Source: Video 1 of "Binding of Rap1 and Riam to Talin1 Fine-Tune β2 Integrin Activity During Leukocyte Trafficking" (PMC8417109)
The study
The authors compare wild-type mice with mice carrying a talin1 that binds Rap1 poorly (Tln1 3mut), mice lacking Riam, and double mutants. They ask how these two routes of bringing talin1 to the membrane affect β2 integrins in blood cells, using living mice and cultured neutrophils.

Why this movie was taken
It is one of four representative intravital microscopy recordings of inflamed cremaster muscle, one per genotype, made 2 hours after TNF-α injection (intrascrotal). By the order of the list this one should be the wild type; no label in the frames confirms it. The image is a single greyscale panel; no fluorescent marker is mentioned. The paper analysed venules of this muscle. The printed clock runs from 00:00 to 24:55; its unit is not stated, but seconds and hundredths is the most likely reading. The file has 1439 frames. Scale bar 30 µm.

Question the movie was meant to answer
How do leukocytes behave in the vessels of inflamed muscle in this genotype, and how fast do they move, if they move?

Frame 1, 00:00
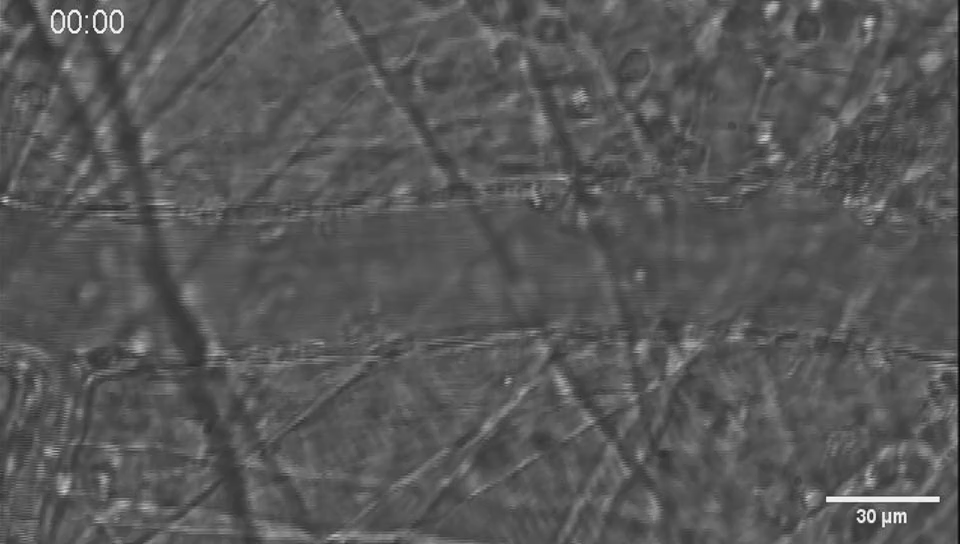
A venule in TNF-α-inflamed cremaster muscle is carrying blood across the field. Its lumen is about 35 µm wide, within the range where leukocytes usually leave the blood. Contrast here comes only from how cells and fibres bend light, so neither talin nor integrins can be seen. The lumen looks smooth and finely streaked, probably because red cells pass too fast to be resolved. Fibres, likely connective tissue, cross the vessel, and a smaller vessel seems to join it at the lower left.

In other work, TNF-α makes the endothelium display E- and P-selectin, which catch neutrophils and let them roll. Selectin and chemokine signals then bring talin1 to β2 integrin tails, through Rap1 or Riam. The integrins extend and bind ICAM-1, which slows rolling and, at high affinity, stops the cell. Weakening talin1 recruitment should therefore give faster rolling and less adhesion; this recording, presumably wild type, is the reference.

For now, several pale round bodies of about 6–8 µm, a plausible leukocyte size, lie in the upstream or downstream end near the junction, some close to the wall. They are probably leukocytes interacting with endothelium, but one frame cannot separate rolling, arrested and free-flowing cells, or give flow direction.

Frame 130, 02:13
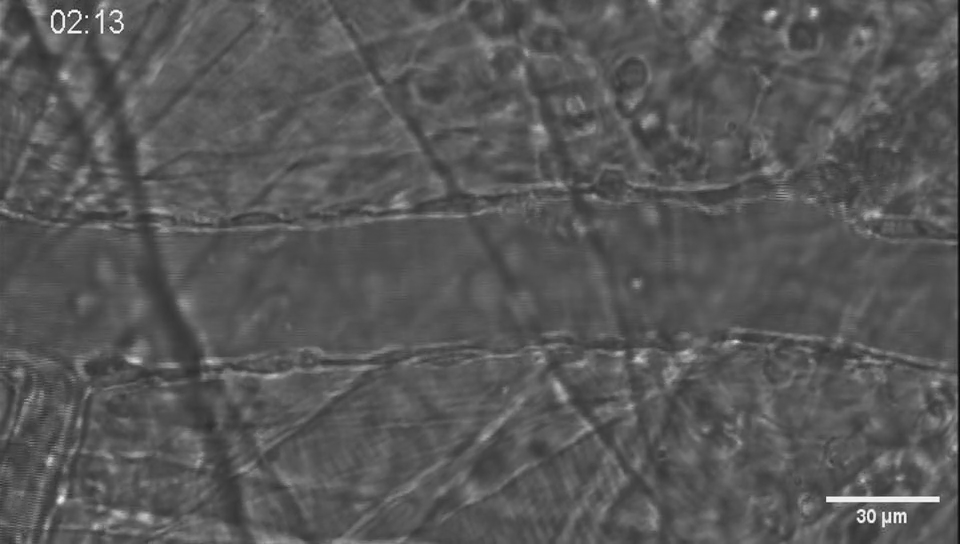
Leukocytes are rolling along this venule's endothelium, all toward the side junction and away from the upper-right branch, so blood flows that way. One cell runs about 90 µm along the lower wall and passes the junction by about 02:05, at 0.7 µm per clock unit. A cell with a 3–4 µm bright core near the upper wall covers about 27 µm, one in mid-vessel about 19 µm, and another on the upper wall only about 10 µm. Such unequal speeds are expected when selectin bonds form and break, and integrin bonds brake some cells more than others.

The pale oval bodies near the junction and the dark body with a bright edge on the junction wall do not move. They are arrested leukocytes or fixed structures of the wall or tissue. The wall swellings are probably endothelial nuclei or pericytes.

The clock carries over at 60, so hundredths is wrong, but it probably counts video frames at 25 per second, since both the clock and the file length then give one minute. On that reading these cells roll at about 2–6 µm/s and the quick one at 18 µm/s. Wild-type leukocytes in this model averaged 3.8 µm/s in other work [PMC4411303].

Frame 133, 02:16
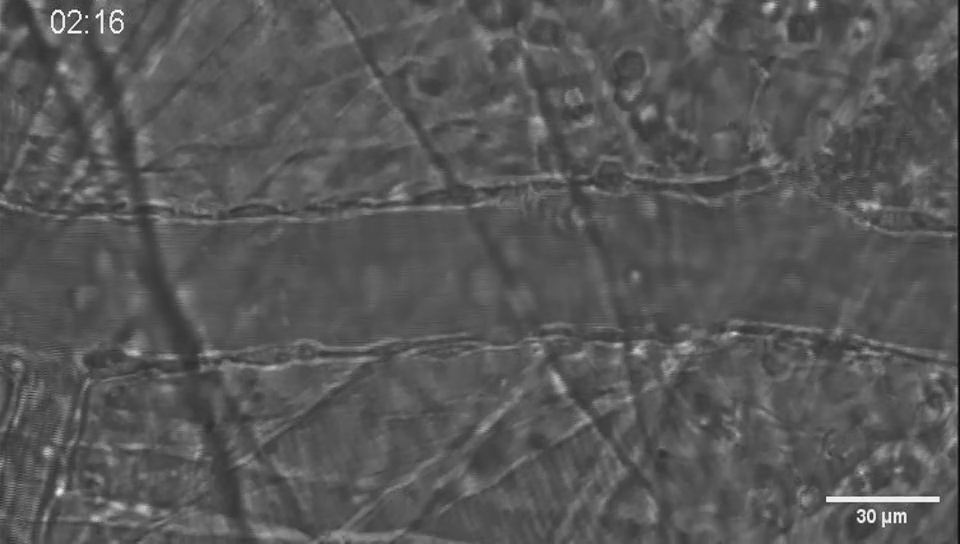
The muscle shifts and carries the venule, with the leukocytes on its wall, by about 2 µm. Both walls, the crossing fibres and the cells outside all move the same way while the lumen keeps its width. This is therefore movement of the whole preparation, probably from breathing, a vessel pulse or a muscle twitch, not dilation or constriction.

The rolling continues, but three clock units are too short to show it: at 0.1–0.2 µm per unit the slow rollers advance only about 0.5 µm, less than the tissue shift. The roughly 8 µm body along the upper wall, the small bright body in mid-vessel and the pale patches near it keep their places relative to walls and fibres, as they did over the preceding two clock minutes, so these are not rollers. They could be arrested leukocytes or structures in the tissue, since either would move with the muscle. The bright edge on the body at the junction wall fades, but a slight focus change could explain that.

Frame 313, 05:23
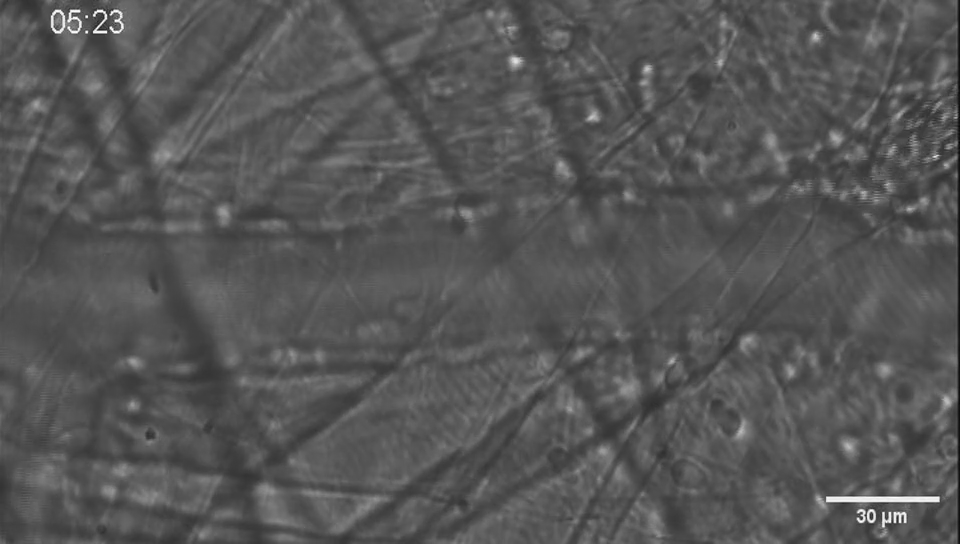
Leukocytes keep rolling toward the side junction while the venule stays in focus, until about clock 04:21. The bright-cored cell near the upper wall brakes beside the thick crossing fibre: after covering about 27 µm in the first two clock minutes, it makes less than 4 µm between 03:07 and 04:40, about 1 µm/s at 25 units per second. The mid-vessel cell also slows, to about 10 µm over the interval. Slowing of this kind is what β2 integrins engaging ICAM-1 do to rolling cells in other work, although local flow or ligand density could also brake them.

The pale oval bodies near the side junction, the body on the junction wall and the one along the upper wall keep their places relative to the fibres, so they are either arrested cells or fixed structures. The junction body's bright edge comes and goes, so its earlier fading was not detachment.

By 05:23 the focal plane has moved to another depth. The wall outlines blur and new fibres cross the vessel, so loss of bodies from view is not release. Faint outlines in mid-vessel may be cells on the near or far face and cannot be called newly adherent. Dense grains at the upper right are probably red cells in a joining vessel.

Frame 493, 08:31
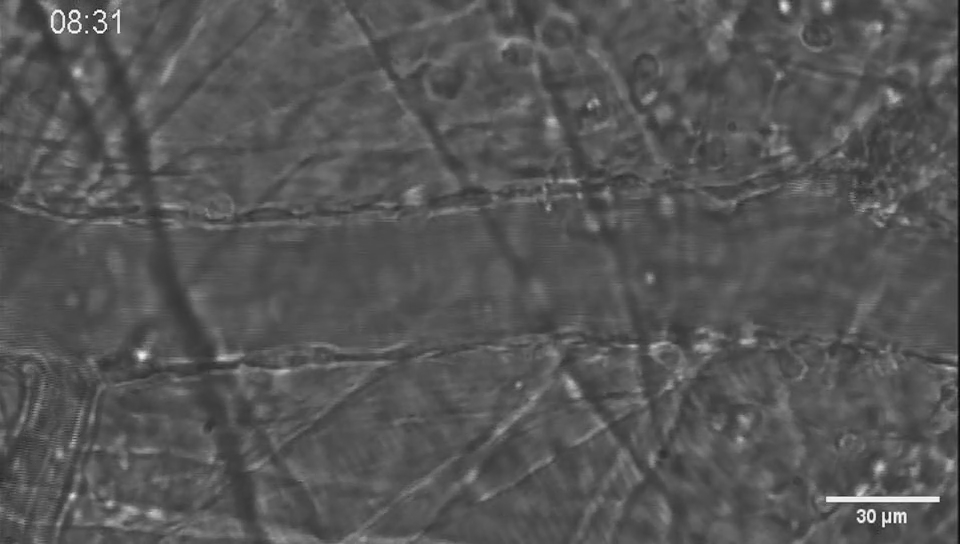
A leukocyte keeps rolling along the upper wall while the focal plane moves back and forth through the muscle. It covers about 20 µm toward the side junction over the interval, about 0.1 µm per clock unit or 2.6 µm/s at 25 units per second. A cell on the vessel face in mid-lumen comes into view from about 08:05 and moves the same way. Blurring hides many others, so their absence is not evidence that rolling paused.

The rounded, bean-like outlines in mid-vessel keep their place whenever that depth returns, from clock 05:23 to 07:28, so they are not rolling. They are arrested leukocytes or endothelial nuclei on the near or far face.

By 08:31 both walls are sharp again, about 38 µm apart as they were at 06:26, so the vessel has not visibly dilated or constricted. The body on the junction wall, the one along the upper wall and pale bodies in the lumen reappear where they were before the plane shifted, so their loss was not release. A rounded body at the lower wall cannot be called newly adherent. The side vessel's fine streaks mark fast blood flow, probably on the same stream.

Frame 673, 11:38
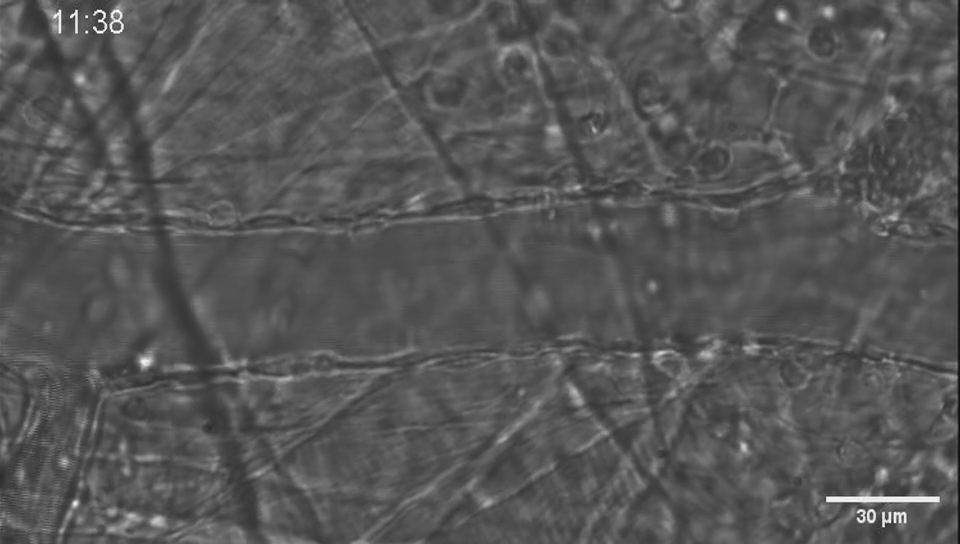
Leukocytes are now seen at several stages of capture, all heading for the side junction. One cell races more than 110 µm along the upper wall from about 10:20 to 11:04, at 2.6 µm per clock unit, so it is barely held or flowing close to the endothelium. Another enters beside the upper-right branch at about 10:23, moves 22 µm in the first 25 units, then slows roughly sevenfold by 11:38. That is the expected passage from a fast, loosely tethered cell to a slow roller, although the bonds that brake it cannot be seen. Others roll steadily: about 25 µm in mid-lumen, 15 µm and nearly 50 µm along the upper wall. At 25 units per second these three average 2–7 µm/s, while the racing cell makes about 65 µm/s.

The body on the junction wall and the one at the lower wall stay fixed, and return in place after the focus change at 10:05. Fixed arrest and fixed wall cells remain alternatives.

Outside the vessel, rounded bodies of about 8–9 µm show no net migration; no cell crosses the wall. The lumen width is unchanged. Red-cell grains in the upper-right branch remain individually resolved while the main lumen stays streaked, so blood there is slower.

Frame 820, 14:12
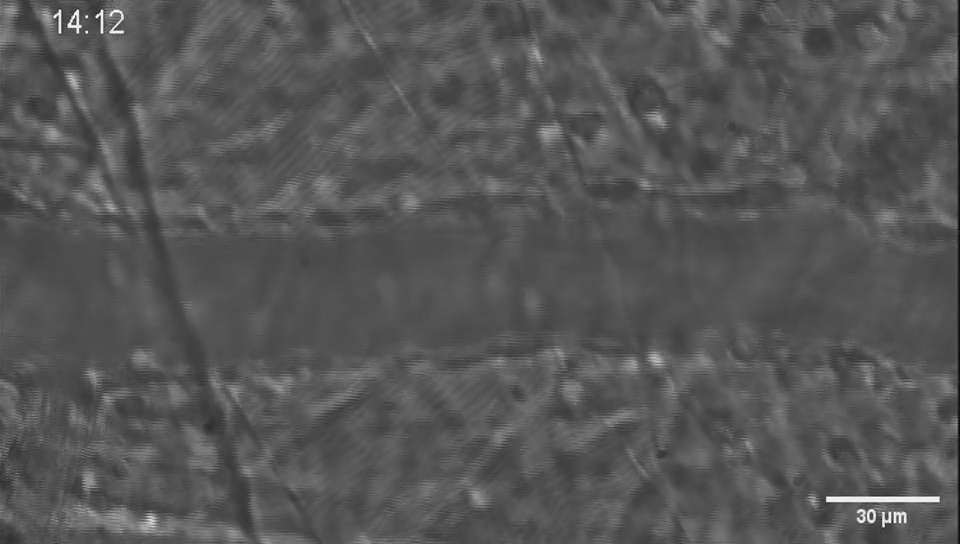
Slow rollers continue through the venule while the tissue is in focus. One mid-lumen cell advances about 18 µm, a second about 11 µm and the cell on the upper wall about 16 µm, all toward the side junction; at 25 clock units per second these are speeds of about 2–3 µm/s. The cell that entered near the upper-right branch has slowed further, to about 7 µm between 11:38 and 13:47. It therefore seems to have settled into slow rolling, rather than stopping or washing away. In other work this regime needs E-selectin plus LFA-1 and Mac-1 [PMC4411303]; none of these is visible here.

The body on the junction wall, the one on the upper wall and the pale oval bodies near the junction keep their places, consistent with arrest but equally with fixed wall cells.

From 13:47 the plane moves, blurring both walls while the thick crossing fibre sharpens, so that fibre lies above or below the vessel's mid-plane. The small pale body in mid-vessel clears with it but was already faintly there, so it is not a new arrest. The grains near the upper-right wall blur too, so their loss says nothing about flow.

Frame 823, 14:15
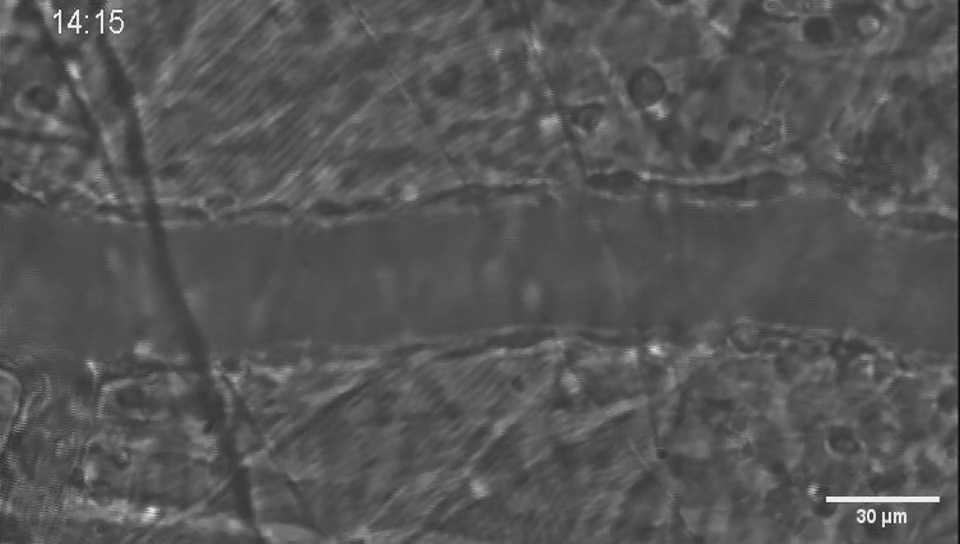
The venule and its surrounding muscle come back into clearer view and are carried together, so this step shows tissue movement rather than a change in leukocyte behaviour. Walls, bright wall spots and the pale oval body in mid-vessel all shift by about 2 µm while lumen width holds. This is probably breathing or a twitch, not a change in vessel tone. The slow rollers followed up to here would advance well under 1 µm in three clock units, which the shift hides; nothing suggests that they stopped.

The dark, flattened body within the upper wall and the rounded one at the lower wall sharpen where faint traces already lay. The spindle shape and wall position of the first suit an endothelial nucleus or pericyte at least as well as an arrested leukocyte. Rounded cells outside the vessel also reappear without visible migration.

Comb-like distortion at 14:12 shows the tissue was moving, so the blur then was not only a focal shift. Similar distortion persists mainly around the side vessel, where it marks fast blood flow.

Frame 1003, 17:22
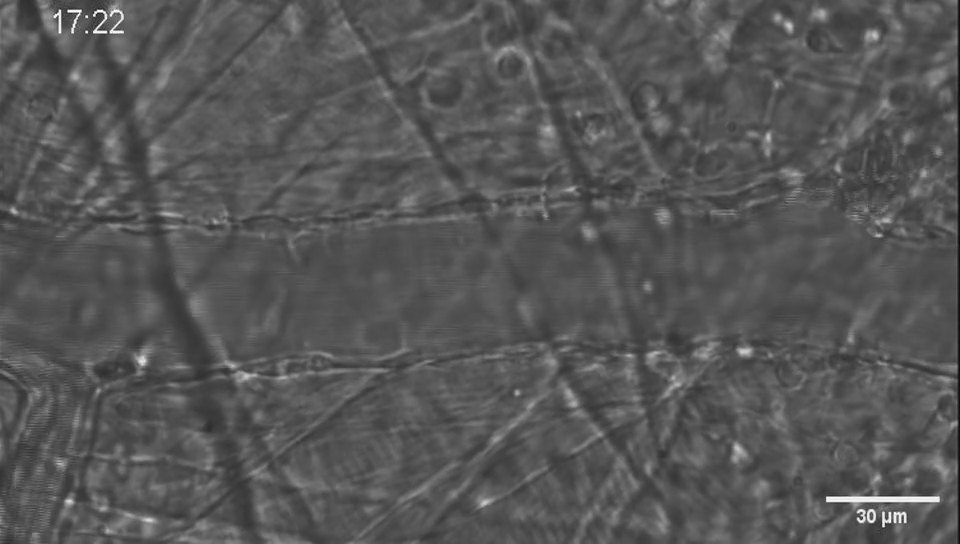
A leukocyte breaks into fast, uneven rolling and then brakes. From about 14:27 it runs some 130 µm along the vessel face toward the side junction, peaks near 1.7 µm per clock unit, and slows about fivefold beside the thick crossing fibre by 17:22. Bonds that repeatedly give way and re-form would produce such a run. Slower cells share the endothelium: one in mid-lumen covers about 24 µm and another about 32 µm, while a third falls to about 5 µm. From 15:36 a large rounded cell enters along the lower wall and advances over 20 µm. Speeds thus span roughly 1 to 40 µm/s in one vessel, at 25 units per second.

The body about 7 µm across that bulges from the upper wall from 14:46 is the slow upper-wall roller now in sharp view. It creeps only about 2 µm by 16:07, as a strongly braked cell would. By 17:22 a forked outline remains there while focus changes, so flattening or crossing is not shown.

A spindle-shaped swelling in the lower wall from 16:20 is more like an endothelial nucleus or pericyte. Lumen width holds near 37 µm. The packed grains return in the upper-right branch.

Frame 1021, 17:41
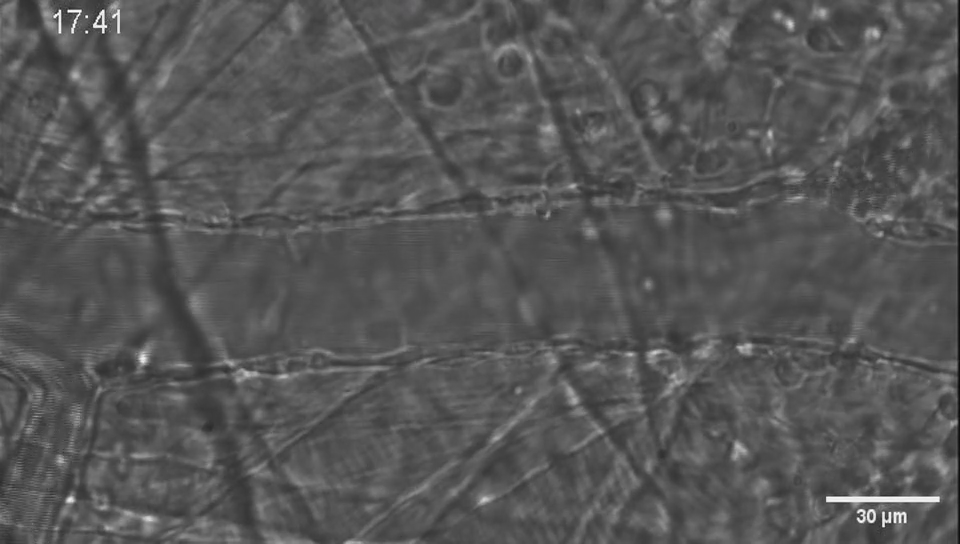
Blood in the upper-right branch drains slowly into the venule. Its grains, probably red cells, rearrange every few clock units and drift down the branch toward the main vessel, while the neighbouring wall and tissue cells hold still. The branch is therefore a tributary, and its direction agrees with the rolling leukocytes, which leave it behind. A dark oval patch with a curved bright edge stays among the grains until about 17:28 and can no longer be made out by 17:38. It may be a cell that paused and left, or packed red cells reshuffling.

In the venule the large rounded cell on the lower wall continues rolling away from the branch, by about 4 µm in these 19 clock units, and slower mid-lumen cells continue too. The junction-wall body, the pale mid-vessel body and the lower-wall spindle keep their places, and lumen width is unchanged, so no detachment or new arrest is shown.

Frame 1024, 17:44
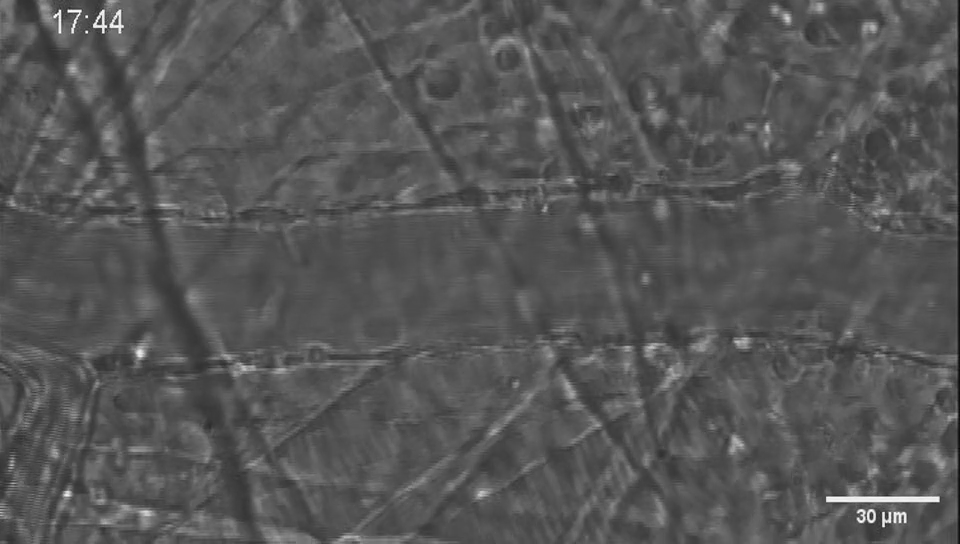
The muscle moves again, carrying the venule and everything attached to it, while the clearest change is in the upper-right branch. Both walls, the crossing fibres, the mid-vessel body and the bright junction-wall body shift the same way by 1–2 µm, and lumen width holds. Comb-like distortion now also affects the walls, so the tissue was moving during exposure, probably from breathing or a twitch. The rolling cells, at a few tenths of a micrometre per clock unit or less, would gain less than 1 µm, which this shift conceals; no fixed body detaches.

In the branch, the dense grains thin out over three clock units and a dark, rounded body about 7–8 µm across stands out. Red cells may have moved on and exposed a leukocyte held there or passing by, but a cell outside the branch, revealed by the shift or a slight focus change, is equally possible. Its arrival was not seen, so I cannot call it adherent. Since comb distortion can come from tissue motion, it is the earlier grain drift beside still tissue that supports slow flow.

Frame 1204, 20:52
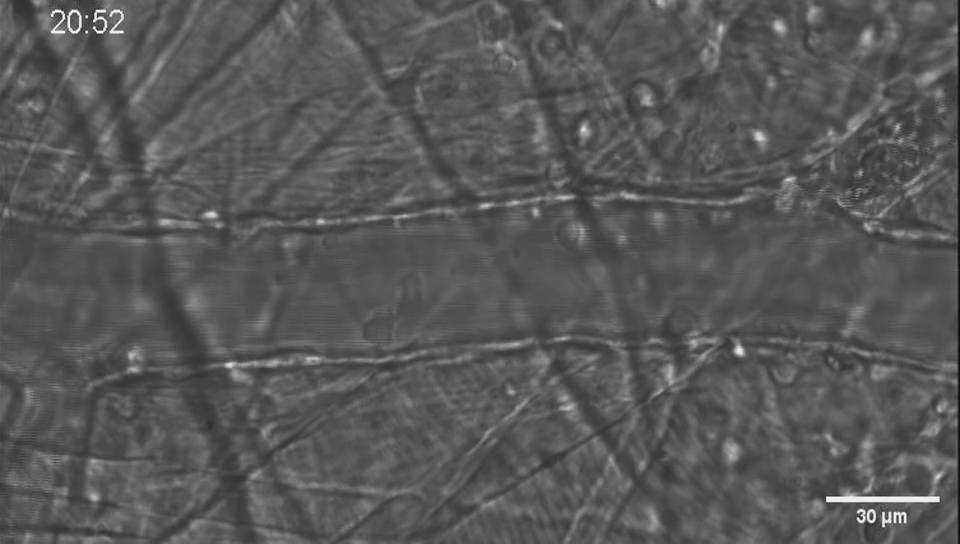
Several leukocytes roll at once in a well-focused venule, each at its own pace. The large cell on the lower wall advances about 41 µm from 17:44, and is the rounded body just inside that wall at 20:52; it was rolling all along and has not newly attached. Near the upper wall one cell starts slowly, then covers about 31 µm, and others in mid-lumen travel 40–55 µm. At 25 clock units per second most make 4–8 µm/s. The body hanging from the upper wall at 18:15 creeps about 9 µm to 20:52, roughly 1 µm/s, so it is a strongly slowed roller. All move toward the side junction, so muscle movement cannot explain them.

The rounded outline about 7–8 µm across beside the crossing fibre near the upper wall does not move. It is clear at 18:47, but it was already there at 15:36, so it is not a new arrest. Staying put while neighbours roll past fits β2 integrin-held arrest, though a fixed cell on the vessel's face remains possible.

Lumen width holds near 37 µm. Red-cell grains in the upper-right branch keep draining toward the venule.

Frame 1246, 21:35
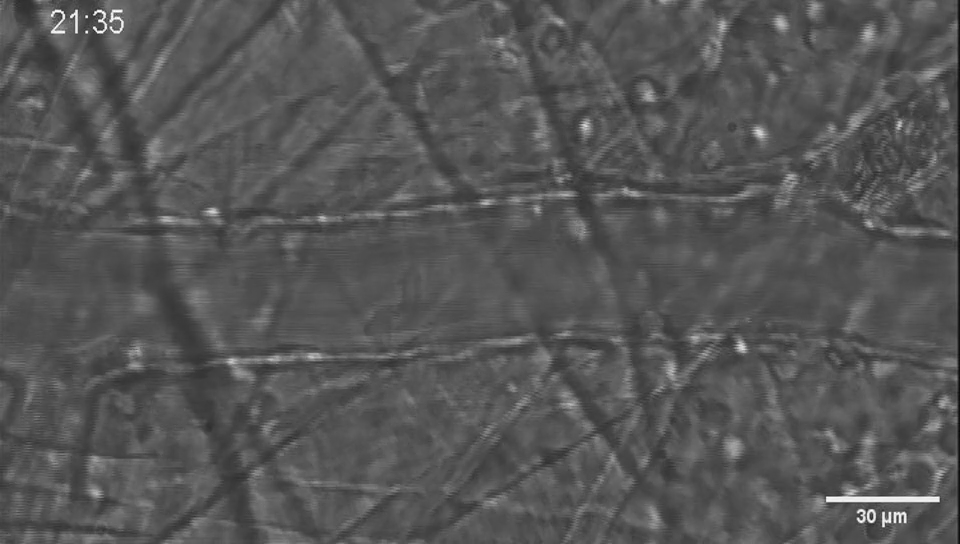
Slow and fast leukocytes pass along the same endothelium. The rounded cell inside the lower wall shifts another 8 µm toward the side junction, while the bright spot just outside that wall barely moves. A second cell crosses nearly 90 µm in under 40 clock units, ending near the upper wall's far part at 21:29; it rolls only loosely or skips between brief tethers. The difference shows how strongly contact with the wall can slow a cell, whether through selectin bonds, integrin bonds or both.

The fast cell also helps to read the clock. Within a single exposure it is displaced by about 1 µm between the two half-pictures, which in video are taken 1/50 s apart, while it advances about 11 µm per new image. A new image therefore comes every 0.1–0.3 s, as expected for 25 clock units per second and far too often for minutes:seconds. The lower-wall cell thus moves at about 5 µm/s, which is slow rolling, and not at a crawling speed; the fast one averages nearly 60 µm/s.

The body near the upper wall keeps its place; its outline fades at 21:35 as tissue motion distorts the image, so release is not shown. Red cells in the branch keep rearranging.

